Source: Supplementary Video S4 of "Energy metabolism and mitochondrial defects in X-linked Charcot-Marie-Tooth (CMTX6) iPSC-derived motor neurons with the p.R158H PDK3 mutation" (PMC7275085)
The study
The authors model CMTX6, an X-linked form of the inherited nerve disease Charcot-Marie-Tooth, caused by the p.R158H mutation in PDK3, a kinase that regulates the mitochondrial pyruvate dehydrogenase complex. They make motor neurons from a patient's induced pluripotent stem cells (iPSCs) and from an isogenic line in which the mutation was corrected with CRISPR/Cas9, and film organelles in their axons.

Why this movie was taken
It shows the isogenic (corrected) control neurons, untreated, at day 32 of differentiation, stained with 100 nM LysoTracker Deep Red for 45 min to label lysosomes; the dye was then replaced with fresh medium. Companion movies show lysosomes in patient neurons and mitochondria in both lines. Single greyscale panel; brighter means more LysoTracker signal. Live confocal imaging, 63X, 37 °C, one image every 2 s for 5 min; the printed clock (min:s) runs from 00:00 to 05:00. The file has more frames than images taken, so some frames repeat. Scale bar 50 µm.

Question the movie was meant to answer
Do lysosomes move along the axons of the control neurons, what share of them move, and how fast?

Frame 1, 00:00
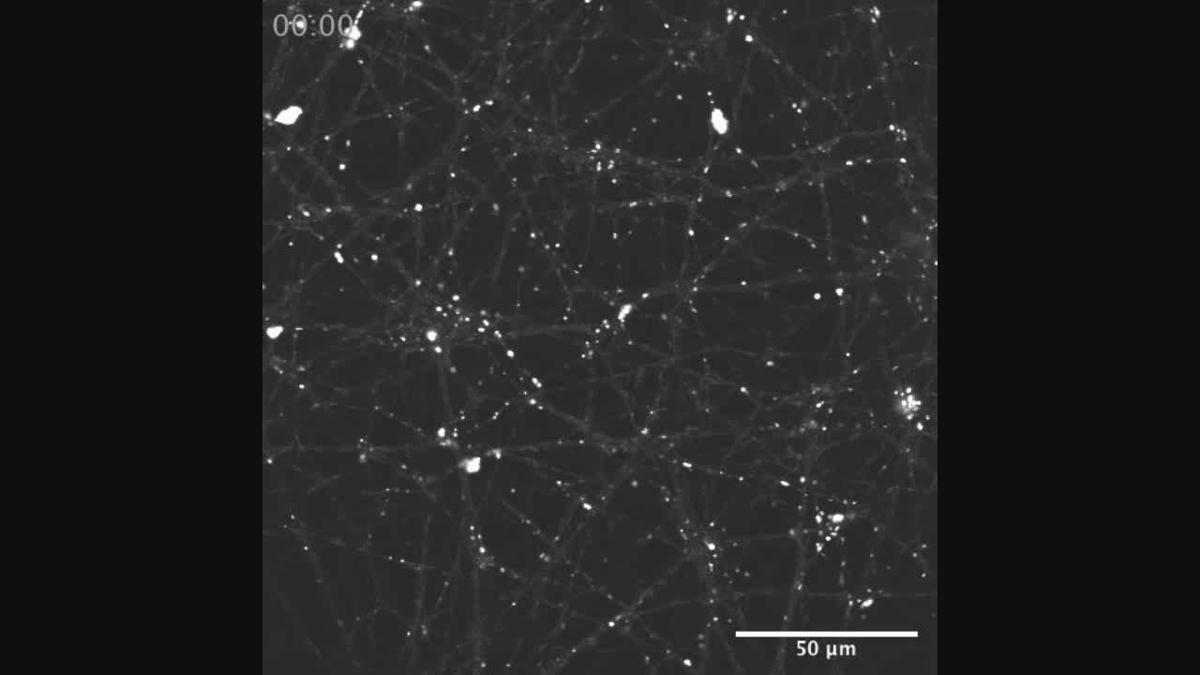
These human motor neurons keep acidic organelles spread throughout a dense mesh of crossing neurites, so the machinery for degradation is present far from any obvious cell body. LysoTracker is a weak base that becomes trapped where the V-ATPase has pumped in protons. The bright puncta strung like beads along faintly stained processes are therefore lysosomes, probably along with late endosomes and autolysosomes, and their strong signal shows that they are holding their acidity.

In other neurons, kinesins carry such organelles toward axon tips and dynein carries them toward the soma along microtubules, with frequent pauses. This traffic brings worn-out material and degradative enzymes together, and the motors burn ATP. That is the link to PDK3: the kinase restrains pyruvate dehydrogenase, and the R158H mutation is reported to make it overactive, which could limit mitochondrial fuel use. These corrected neurons set the baseline.

At the start, single puncta are scattered along many axons, while others gather in clusters, some near where neurites cross, perhaps at varicosities or points where cargo stalls. The few much larger bright bodies may be packed lysosomes or acidic debris from dying cells. One frame cannot separate moving from parked organelles, and with no somata clearly identifiable, the direction of transport along any axon is unknown.

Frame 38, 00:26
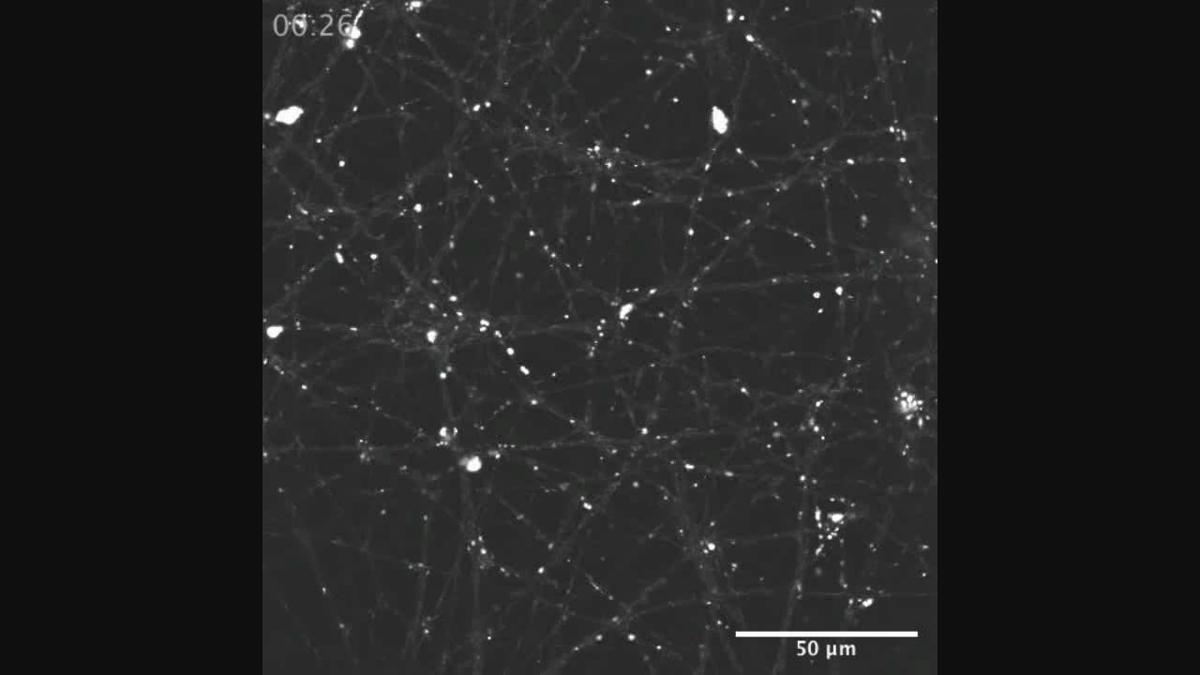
The control axons are moving some of their lysosomes while holding many in place. Along the neurite running out of the central-left cluster, two closely spaced puncta stay put for roughly the first 12 s, then travel back toward the cluster together, covering about 5 µm by 00:26, or roughly 0.3–0.4 µm/s. A start after a pause, followed by a steady one-way run along the axon, suggests motor-driven transport rather than diffusion. The pair may be sharing a track, or be tethered to each other.

An elongated organelle on another neurite, in the lower middle of the field, appears to cover about 16 µm over the whole interval, so motile lysosomes do not share one pace. Without identified somata, neither run can be assigned to dynein or kinesin.

The largest bright bodies and the dense clusters barely shift, so the field itself is stable. These stationary organelles could be docked, crowded or debris.

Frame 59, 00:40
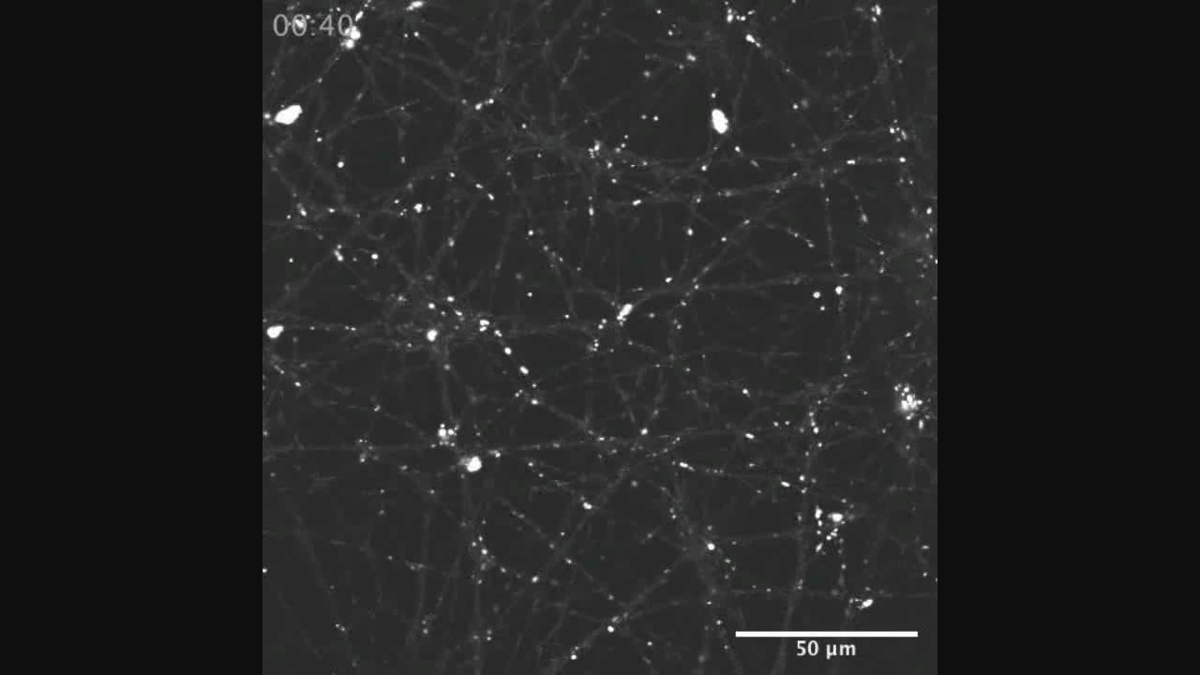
The control axons can turn a lysosome round, so a single organelle is probably coupled to motors of both directions. The elongated organelle in the lower middle that ran away from the lower-right cluster in the first 26 s halts, then from about 00:28 runs back along the same neurite, covering roughly 16 µm by 00:40 (average near 1.1 µm/s, peaking near 1.8 µm/s). Reversal on one track fits a switch between kinesin and dynein; in other cells the lysosomal GTPase ARL8 links lysosomes to both (PMC9452499). Its neighbour on what looks like the same neurite barely shifts, which argues against a general loss of tracks or ATP there.

On the neurite below the central-left cluster, one punctum runs toward the smaller cluster next to a large, stationary acidic body. It covers about 11 µm by 00:34, near 1.3 µm/s, and about 16 µm by 00:40, when it stops at the cluster's edge but remains separately visible. That fits parking or docking, not fusion.

The pair that ran earlier has stopped and kept its spacing, so its run was brief and ended in a pause.

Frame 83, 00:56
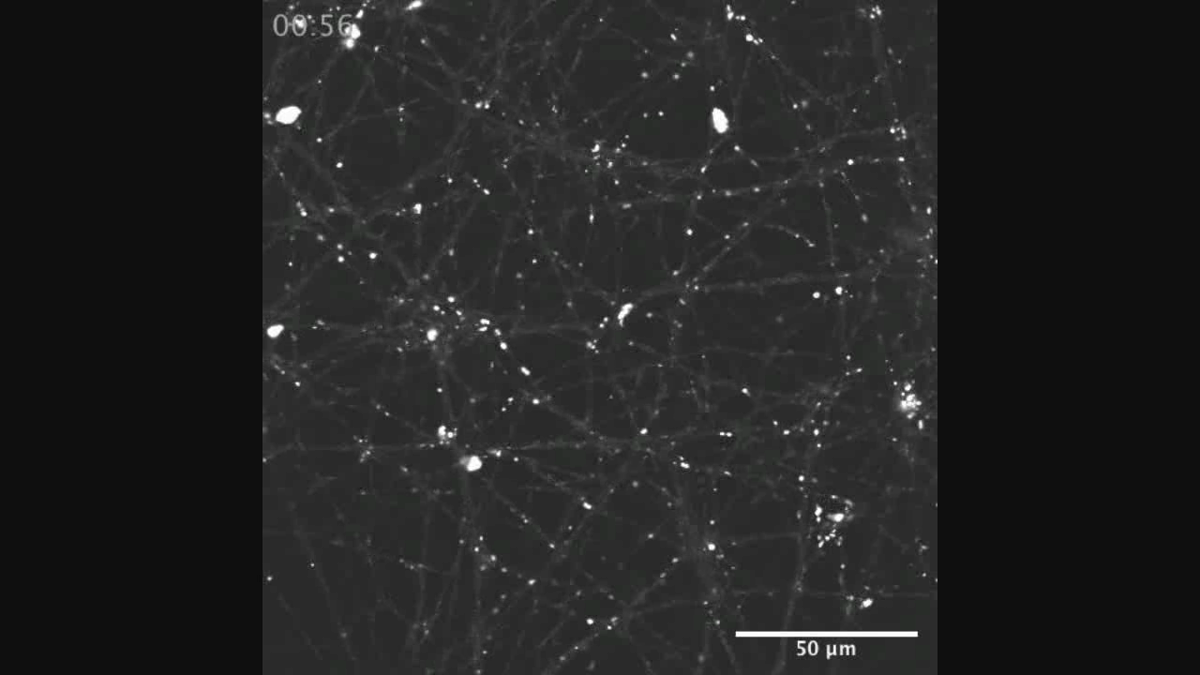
The control axons show that neighbouring lysosomes start and stop independently, even on the same neurite. The pair near the central-left cluster stays parked with its two puncta still side by side, while a separate punctum nearer the cluster creeps about 2 µm toward it. The pair's lasting contact keeps tethering between its members possible, but the neurite plainly does not move its cargo as one.

At the smaller cluster next to the large acidic body, the punctum that arrived by 00:40 stays put, while a smaller one leaves from about 00:42 and travels some 10 µm back up toward the central-left cluster by 00:56. Traffic here runs both ways, and a cluster can release cargo as well as receive it.

Right of the field's middle, an elongated organelle barely moves until about 00:44, then runs leftward about 5 µm by 00:52 (roughly 0.65 µm/s). By 00:56 two adjacent puncta lie there, through drifting apart, fission or an arrival.

The organelle that reversed keeps going toward the lower-right cluster: about 10 µm by 00:48, a pause of some 4 s beside another punctum, then past it to the cluster's far side by 00:56. Most puncta remain parked, so acidity alone does not make a lysosome motile.

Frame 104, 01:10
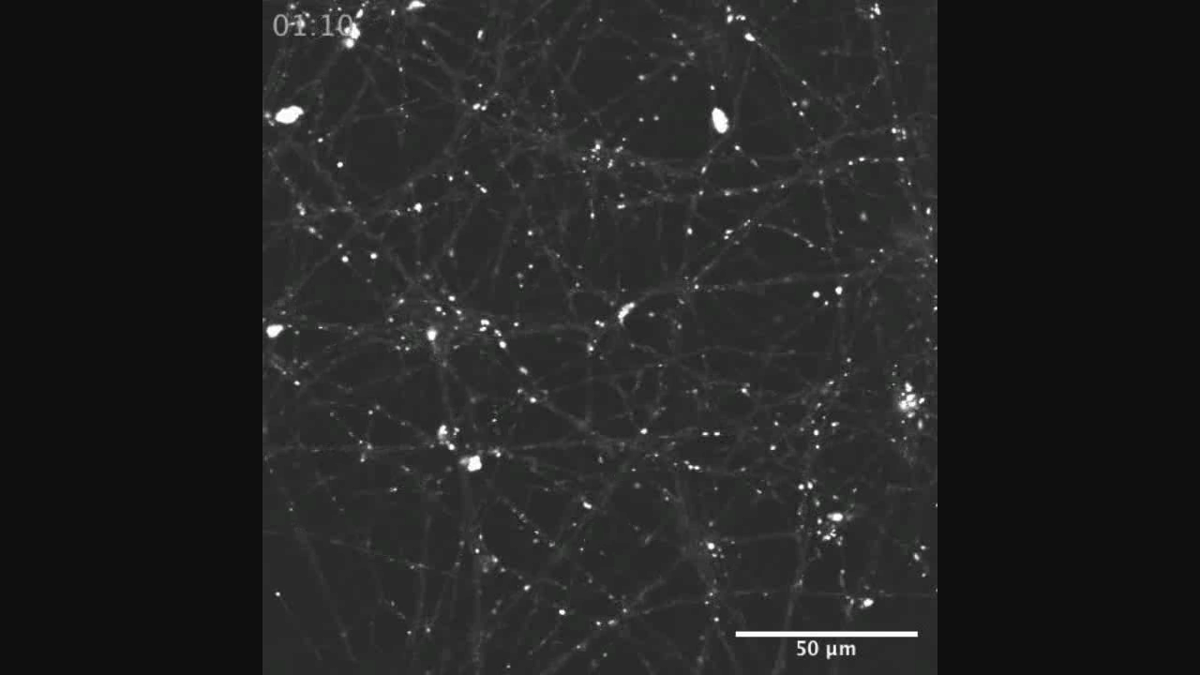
The control axons carry one lysosome past a crowded cluster while the cluster gives up another, so crowding does not block a moving organelle. The elongated organelle that had reversed and travelled toward the lower-right cluster skirts it, emerges on the far side by 00:58 and runs outward. It covers about 24 µm between 00:56 and 01:10, near 1.7 µm/s, leaving the cluster's own bright members in place. It was therefore passing through, probably on a neurite that crosses over the cluster, rather than being released from it.

After 01:04, a second organelle does leave the opposite edge and travels about 7 µm to a parked punctum, stopping beside it. That one looks like a true departure, so a cluster can be a waiting point rather than a dead end.

To the left, the two puncta that appeared by 00:56 creep together by about 4 µm with changing spacing, so they are separate organelles; that alone cannot distinguish fission from arrival. On a neighbouring neurite, an elongated organelle creeps a shorter distance the opposite way and resolves into two puncta. The large acidic bodies remain parked.

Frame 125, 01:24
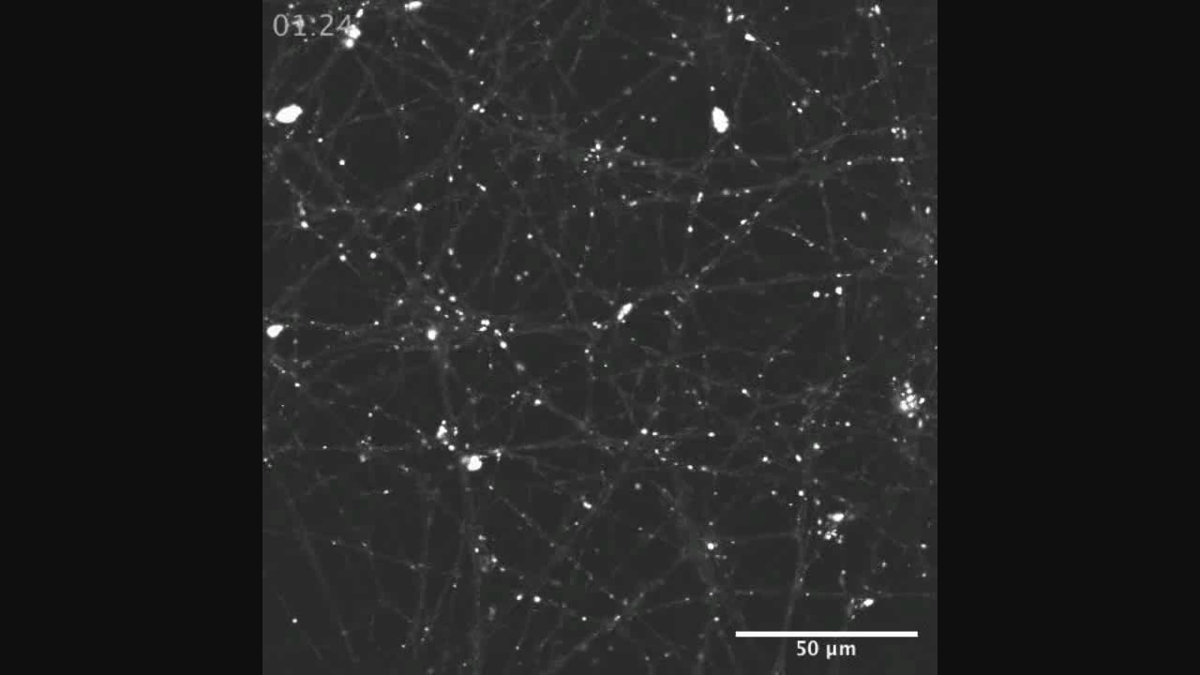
The control axons are separating neighbouring lysosomes, launching one while leaving the other parked. Right of the field's middle, one of the two puncta that had crept together starts soon after 01:10 and runs leftward along its neurite. It covers roughly 9 µm by 01:18 (about 1.1 µm/s), keeps going, and reaches about 14 µm by 01:24, close to a parked punctum further along. Its partner shifts less than 1 µm until about 01:18 and then only creeps after it. This confirms that the pair are independent organelles.

On the neurite just below, the two puncta from the elongated organelle stay close until about 01:18, then draw apart by about 2 µm as one slides slowly the opposite way.

Above the lower-right cluster, another pair splits: one punctum climbs about 8 µm, mostly between 01:12 and 01:18, then stops beside other puncta.

The stay-or-go choice therefore probably lies with each organelle's own motors and tethers, since nearby lysosomes share much the same local ATP supply. The large acidic bodies still do not move.

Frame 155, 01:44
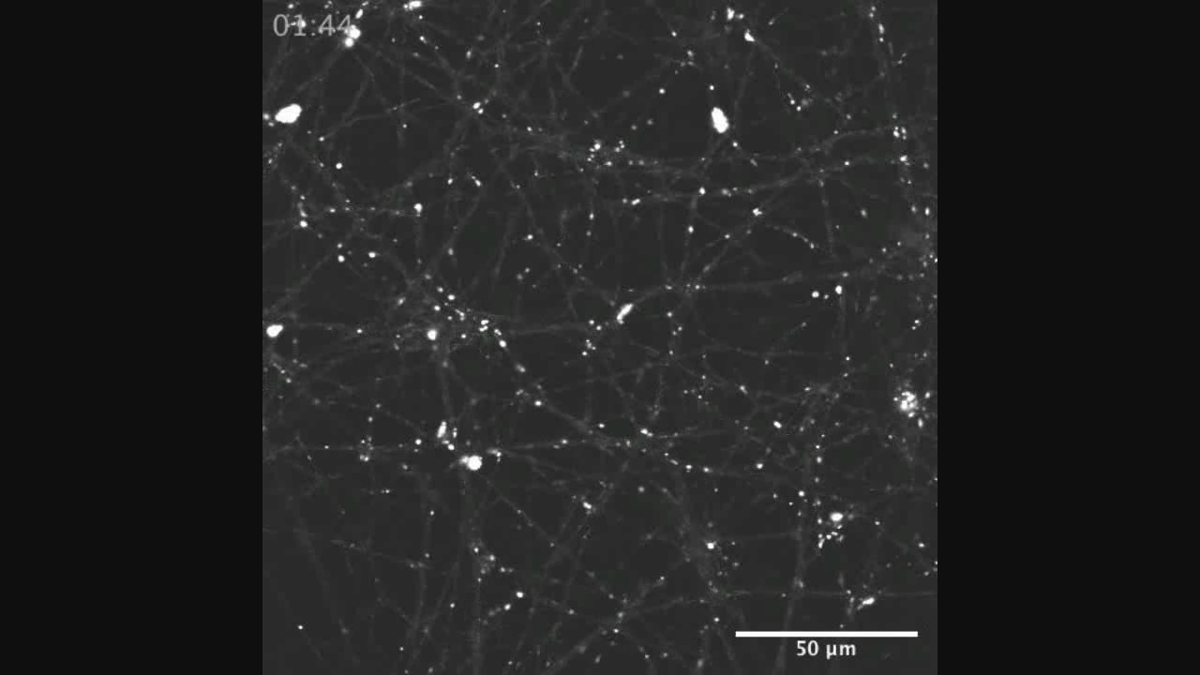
The control axons now let one lysosome pass a parked one while the next stops there, so a stationary organelle does not close the neurite. The punctum that had been running leftward right of the field's middle reaches a parked punctum by about 01:26, stays against it for some 4 s, then reappears on the far side by 01:32 and continues, about 15 µm further on by 01:44. Its former partner then follows the same neurite for about 17 µm, at up to 1.7 µm/s, and halts beside the parked punctum by 01:40. Brief contact, parallel tracks or room to squeeze past could explain the passage; the different outcomes again point to each organelle's own motors and tethers.

Above and left of the lower-right cluster, an elongated organelle stays parked until about 01:36. It then travels obliquely up and left, about 11 µm by 01:44, or near 1.4 µm/s.

On a diagonal neurite nearby, an organelle instead creeps only about 3 µm, closing on its neighbour until the two nearly merge; contact cannot be told from fusion here.

The large acidic bodies and most clustered puncta remain in place, so only a minority is moving over these 20 s.

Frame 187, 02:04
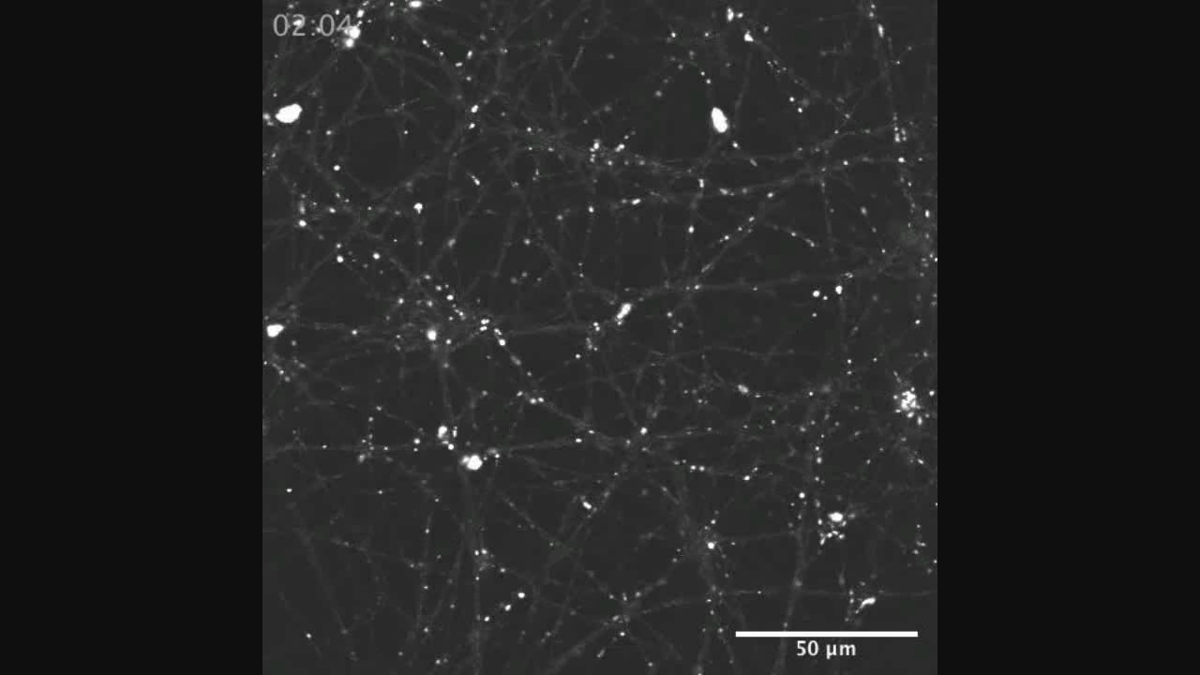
The control axons bring two long lysosome runs to an end, both beside organelles that were already parked. The elongated organelle that set off after 01:36 keeps going up and left, covering roughly 13–14 µm more. It moves at over 1 µm/s at first, drops to about 0.5 µm/s by 01:58, and nearly stops where a smaller punctum was waiting; by 02:04 the two cannot be resolved. This could be docking, fusion or simply overlap. The slowdown probably reflects fewer engaged motors, a tug from opposing motors or local crowding.

The lysosome that had passed a parked punctum continues leftward and upward about 18 µm, near 0.9 µm/s, and reaches another parked punctum below the central-left cluster by 02:04, where the two still appear separate. Since leaving its partner soon after 01:10 it has covered roughly 45 µm in under a minute, with only one brief stop.

On the diagonal neurite right of the field's middle, the puncta that had nearly merged come apart: one moves about 5 µm up and right by 01:54, while another shifts slightly the opposite way. That favours brief contact over stable fusion.

The large acidic bodies and most clustered puncta stay parked.

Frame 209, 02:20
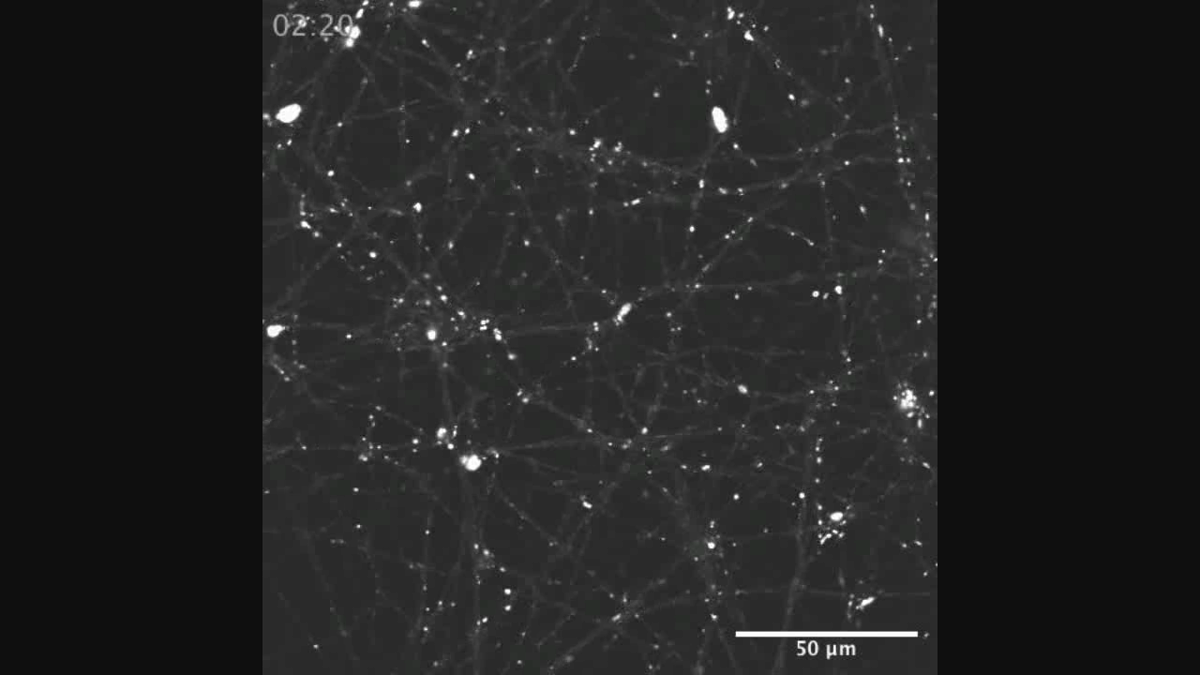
The control axons mix sustained lysosome runs with slower travel. On a neurite leading toward the lower-left acidic body, one punctum travels rightward about 18 µm over the interval, near 1.1 µm/s; another, further right, covers about 13 µm at about 1 µm/s before stopping. Motor-driven transport is clearly still active.

Near the top left of the field, two bright puncta start one behind the other. The trailing one moves down and left about 8 µm, averaging near 0.5 µm/s, and overtakes the other at about 02:14, while its neighbour shifts only about 2 µm. Passing side by side means that they are not tethered and are probably on separate microtubules or neurites.

On the neurite running from the central-left cluster, the lysosome that arrived by 02:04 can no longer be told apart from its parked neighbour. Nearer the cluster, the dim pair that moved early in the recording draws into one compact, brighter body, through closer contact or better focus.

Left of that cluster, a bright punctum dims from about 02:08 but travels about 9 µm up and left by 02:20, toward a parked elongated body. It left its neighbour, so lost acidity is not needed to explain its disappearance.

